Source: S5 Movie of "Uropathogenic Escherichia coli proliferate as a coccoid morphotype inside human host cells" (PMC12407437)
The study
The authors infect cultured immortalised human bladder epithelial cells (PD07i) with the cystitis strain UTI89. They film single bacteria inside the live host cells to study their growth, shape and division, and the behaviour of their division proteins.

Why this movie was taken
It follows two division proteins together in the same intracellular bacteria. UTI89 co-expresses FtsZ-mCherry (FtsZ can assemble into a ring, the Z-ring, at the division site) and mCitrine-FtsN (FtsN is an essential division protein linked to septal cell wall synthesis). Left: FtsZ-mCherry, greyscale. Middle: mCitrine-FtsN, greyscale. Right: merge, FtsZ magenta and FtsN green. Host cells are not shown in a separate channel. Live imaging with HILO illumination at 37 °C and 5% CO2, starting about 6 h after infection. The printed clock runs from 0 to 130 min over 14 frames, so about 10 min per frame. Scale bar 1 µm.

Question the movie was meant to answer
Where are FtsZ and FtsN in an intracellular bacterium over time, and how do their positions, extents and timing compare?

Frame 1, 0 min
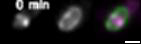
This UTI89 bacterium is living inside a bladder epithelial cell, about 6 h after infection, and the two reporters mark different stages of its division machinery. FtsZ, a cytoplasmic tubulin homologue, polymerises at midcell under the membrane and recruits the other division proteins. FtsN spans the inner membrane and, in laboratory-grown E. coli, arrives late; it helps activate septal wall synthesis by FtsWI and accumulates through positive feedback as the septum is built. The movie asks whether that order, and the overlap of the two proteins, holds in the host cell.

The bacterium is now short and plump, roughly 2 by 1.2 µm, with no clear constriction. FtsZ has already gathered near midcell, in a bright focus on one flank with weaker signal reaching the opposite flank. This fits an uneven or tilted Z-ring seen from the side, though a partly assembled ring or a cluster is also possible. FtsN still lies mostly around the whole envelope, as expected for a membrane protein not yet committed to the septum. It is modestly enriched on both flanks near midcell, more so opposite the FtsZ focus, so some recruitment may have begun. FtsZ is thus the more concentrated of the two, probably in a cell preparing to constrict.

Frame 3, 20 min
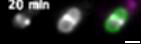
The bacterium has now recruited FtsN to the plane already marked by FtsZ. FtsN first built up as a focus on one flank at 10 min, with only a faint trace across the cell, and by 20 min it spans midcell as a band. Much of the rise between 10 and 20 min is shared by the whole envelope, which brightened by about a third, perhaps from focus or expression. FtsN's share at midcell grew mainly between 0 and 10 min; the change by 20 min is chiefly its spread from one flank to the other. In laboratory-grown E. coli, early FtsN is brought in by FtsA under the Z-ring, and later FtsN by denuded septal glycan (PMC9525312). Which of these acts here is not shown.

FtsZ went from an oblique band at 10 min to two foci on opposite flanks, supporting the earlier reading of an uneven ring seen side-on. The proteins share the division plane but not the same distribution: FtsZ is strongest on one flank, FtsN on the other. The FtsZ foci have not drawn closer and the waist is not clearly indented, so FtsN accumulation precedes obvious constriction here.

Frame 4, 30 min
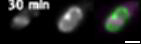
The bacterium has not held its FtsN band: within 10 min, FtsN has fallen back to one compact focus on the flank where it was already strongest. The rest of midcell is now close to envelope level, and a weaker patch lies near one pole. The envelope outline remains clear, and midcell's share of FtsN is back near its opening level, so general signal loss would not explain this; FtsN has probably partly dispersed from the site.

FtsZ changed the opposite way, from two foci to a dimmer, broader oblique band across midcell, slightly offset from the FtsN focus. The bacterium's FtsZ signal as a whole hardly fell, so FtsZ has mostly spread out. This may reflect filaments rearranging in an unstable ring; in UTI89 filaments, Z-rings form, come apart and re-form (PMC9233674). The neighbouring object in the FtsZ channel is also smeared, so focus or movement could contribute, although that would not easily turn FtsZ into a band and FtsN into a focus at once.

No constriction has followed and the cell is still plump, so the FtsN band at 20 min did not lead directly into division.

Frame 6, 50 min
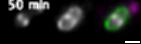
The bacterium has gathered both proteins again at one division plane, but it has not yet clearly begun to constrict. By 40 min, FtsZ has condensed from its diffuse band into a strong focus on the flank where FtsN persisted, with a weaker one opposite. FtsN again reaches across midcell towards that second flank, more weakly than at 20 min. By 50 min the two FtsZ foci are more even, now brighter on the opposite flank, as could happen if treadmilling filaments keep redistributing around the ring.

The FtsZ foci lie about 0.45 µm apart, no closer than the two ends of the oblique band at 10 min, so their spacing does not yet show a narrowing ring. The cell keeps a midcell width of about 1 µm, unchanged since 10 min. One flank may be slightly notched, but the dip is under 0.1 µm and cell tilt could mimic it. FtsN's partial return means the site was not abandoned at 30 min. FtsN remains around the envelope, while FtsZ is confined mainly to midcell; the FtsZ-channel spot beyond one pole lies outside this cell.

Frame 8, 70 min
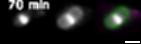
The bacterium is now constricting, with both proteins concentrated at the division plane. FtsN rose first as a strong band across midcell at 60 min, when FtsZ was still lopsided: bright on one flank, with a tail towards the other, and the cell's width there had not changed. By 70 min the midcell width falls from about 1.0 to 0.86 µm, the first clear narrowing, so this recruitment, unlike that at 20 min, accompanies constriction. The FtsN band has persisted but shortened.

FtsZ now forms one intense patch, about 0.7 µm across, as expected when a ring becomes too small to resolve its two sides. Its core is at the display limit, which could also hide two close foci. The proteins overlap more than before, though FtsN reached further across midcell than the main FtsZ focus at 60 min. Septal wall synthesis that retains FtsN is a likely cause. The bacterium holds no more total FtsZ signal than in the opening frames, so the brighter patch is probably mainly FtsZ gathered into a smaller space. FtsN still outlines both halves, and the daughters have not separated.

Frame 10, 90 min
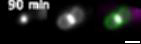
The bacterium is narrowing its septum further, and the two proteins are separating in extent: FtsZ contracts to a point while FtsN stays spread across the division plane. FtsZ shrinks from a broad patch to a short bar at 80 min, then by 90 min to a round focus a little under 0.5 µm across, near the smallest size seen here, centred within the FtsN band. Its signal there also falls by at least a third from 70 min, so FtsZ is already leaving as it contracts. The FtsN band keeps roughly its 70 min length and rises to nearly three times the side-wall signal.

FtsZ probably follows the shrinking inner edge of the septum, while FtsN may be held partly by wall already built behind it. In laboratory-grown E. coli, FtsN's SPOR domain binds denuded septal glycan and the FtsN ring comes apart later than the FtsZ ring (PMC9525312); FtsN at midcell rises again as FtsZ starts to leave (PMC9426451). Stronger FtsN signal could exaggerate the difference in length, but not FtsZ's change from bar to point.

The notch has deepened on both flanks, more on one, yet the daughters remain joined. One half's envelope has dimmed, possibly because it is tilting out of focus.

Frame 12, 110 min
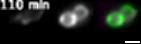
The bacterium has taken its Z-ring apart, and two rounded daughters now lie against each other with FtsN still between them. By 100 min FtsN had followed FtsZ inward, shrinking from a band to a compact focus over FtsZ, which was already dimming.

By 110 min the FtsZ focus is gone, leaving faint, diffuse signal and a weak patch near the new pole of the brighter daughter. FtsZ has probably dispersed into the cytoplasm, where it can be reused; a new Z-ring is not evident. FtsN now outlines both daughters, with a broad arc remaining at the brighter daughter's new pole at well over the side-wall signal, consistent with FtsZ leaving first. That daughter's old pole is bright too, so tilt or focus may contribute.

The deep notch and separate outlines suggest that division is complete or nearly so, but membrane fission itself is not resolved and the daughters still touch.

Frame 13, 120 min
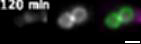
The daughters still share an FtsN-rich contact after the intense FtsZ focus has gone, so the division machinery is being dismantled in steps. FtsN has resolved from the 110 min arc into a compact focus where the two new poles meet, while FtsZ remains dim and diffuse, with only a weak patch near that junction. FtsN is probably held by the last septal glycan being split, consistent with its SPOR domain. Two touching envelopes would also add their signals there, but the contact is about twice as bright as the side walls, more than in the study's FtsN-only movie once its septal foci have gone, so overlap alone is unlikely to explain it.

The daughters' envelopes are now similarly bright, and the extra signal at the brighter daughter's old pole has gone, so tilt or focus probably explains much of the 110 min asymmetry.

Both daughters are rounded with a deep notch between them, but fission remains unresolved. Neither has assembled a clear new Z-ring; the strong FtsZ-channel spot lies outside them, possibly in a neighbouring bacterium.

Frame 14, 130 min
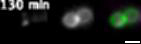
The daughters are probably at or past the end of division, still joined by an FtsN-rich contact, and whether either has begun its next cycle cannot be told. FtsZ shows a compact focus on one flank of the brighter daughter, with a fainter patch on the opposite flank. The two lie roughly across its middle, away from the old septum, while its sister has only weak, diffuse FtsZ. This could be an early, uneven Z-ring built from recycled FtsZ. However, the focus is no brighter than the weak patch seen in this daughter at 110 min, which had not persisted in place at 120 min, so a transient cluster is at least as likely.

FtsN shows no matching enrichment at the FtsZ focus. Its strongest signal has spread into a cap on the brighter daughter's new pole, trailing along one flank. The cap is dimmer than the 120 min focus, but the envelope dimmed with it, so relative to the side walls FtsN is as strong at the junction as before. FtsN is therefore still held at the last septum, with no clear sign of leaving over these 10 min.

The sister's envelope is dimmer and partly overlaps, so tilt may make the cap look one-sided. The daughters remain in contact, and fission is still unresolved.

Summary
In this intracellular UTI89 bacterium, FtsZ marks midcell first, and FtsN then joins the site where the septal wall is built. At 0 min FtsZ was already gathered unevenly at midcell, while FtsN mostly lined the envelope with slight enrichment on the flanks. FtsN formed a flank focus at 10 min and a band across midcell at 20 min, but by 30 min it had fallen back to one flank focus and FtsZ had become diffuse, with no clear constriction. Both proteins gathered again at 40-50 min, still without measurable narrowing. FtsN formed a strong, lasting band at 60 min, and the midcell width first clearly fell at 70 min, from about 1.0 to 0.86 µm. From 70 to 90 min FtsZ condensed from a patch to a point and lost at least a third of its signal there, as expected of a closing ring that is coming apart. FtsN became compact at 100 min as FtsZ dimmed further. By 110 min the FtsZ focus had gone and two rounded daughters touched; FtsN remained at their junction to 130 min. Membrane fission itself was not resolved.

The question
The movie answers this partly. Both proteins use the same midcell plane, clearest at 60-100 min. FtsZ is confined mainly to that plane until it disperses, whereas FtsN also lines the whole envelope. FtsZ was more concentrated there at 0 min; FtsN spanned midcell by 20 min and, lastingly, from 60 min. FtsN reached further across midcell than FtsZ at 60 and 80-90 min (about 0.7 against 0.5 µm at 90 min), then shrank to a focus of similar size at 100 min. FtsZ dispersed first, by 110 min, while FtsN at the junction stayed about twice as bright as the side walls at 120-130 min. This fits laboratory-grown E. coli, where FtsN disassembles later than FtsZ (PMC9525312). Initial FtsZ assembly preceded the movie and FtsN's departure falls after it, so neither the arrival delay nor the full departure delay can be measured. This is one division, at 10 min intervals, with tilt and focus changes and clipped brightness in the strongest bands.

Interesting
1. FtsN recruitment may be reversible: its share at midcell fell at 30 min nearly to the opening level, before lasting recruitment at 60 min. Septal synthesis may need a threshold to sustain FtsN. Confidence is low to moderate: the 20 min band coincided with brightening of the whole envelope, roll or focus could contribute, and FtsN in the study's FtsN-only movie also alternates between bands and flank foci. Faster volumetric imaging with a septal wall-synthesis label, and FtsN SPOR-domain mutants, would test this.

2. The bacterium divided with little net lengthening: it was about 2.0 µm long from 0 to 90 min, and the touching pair measured about 2.2 µm at 110 min. Division may outpace elongation inside the host, giving near-spherical daughters. Confidence is moderate for the short shape but low for the cause, since tilt shortens projected length and the fusions could affect growth. Three-dimensional membrane imaging of untagged and tagged bacteria, inside and outside host cells, would separate these.

3. FtsZ formed a weak focus across the middle of one daughter at 130 min, while FtsN was still at the old junction. Successive division cycles may overlap. Confidence is very low: it is one frame and one daughter, and the focus is no brighter than a short-lived patch at 110 min. Longer tracking of both daughters would show whether such a focus becomes a constricting ring.

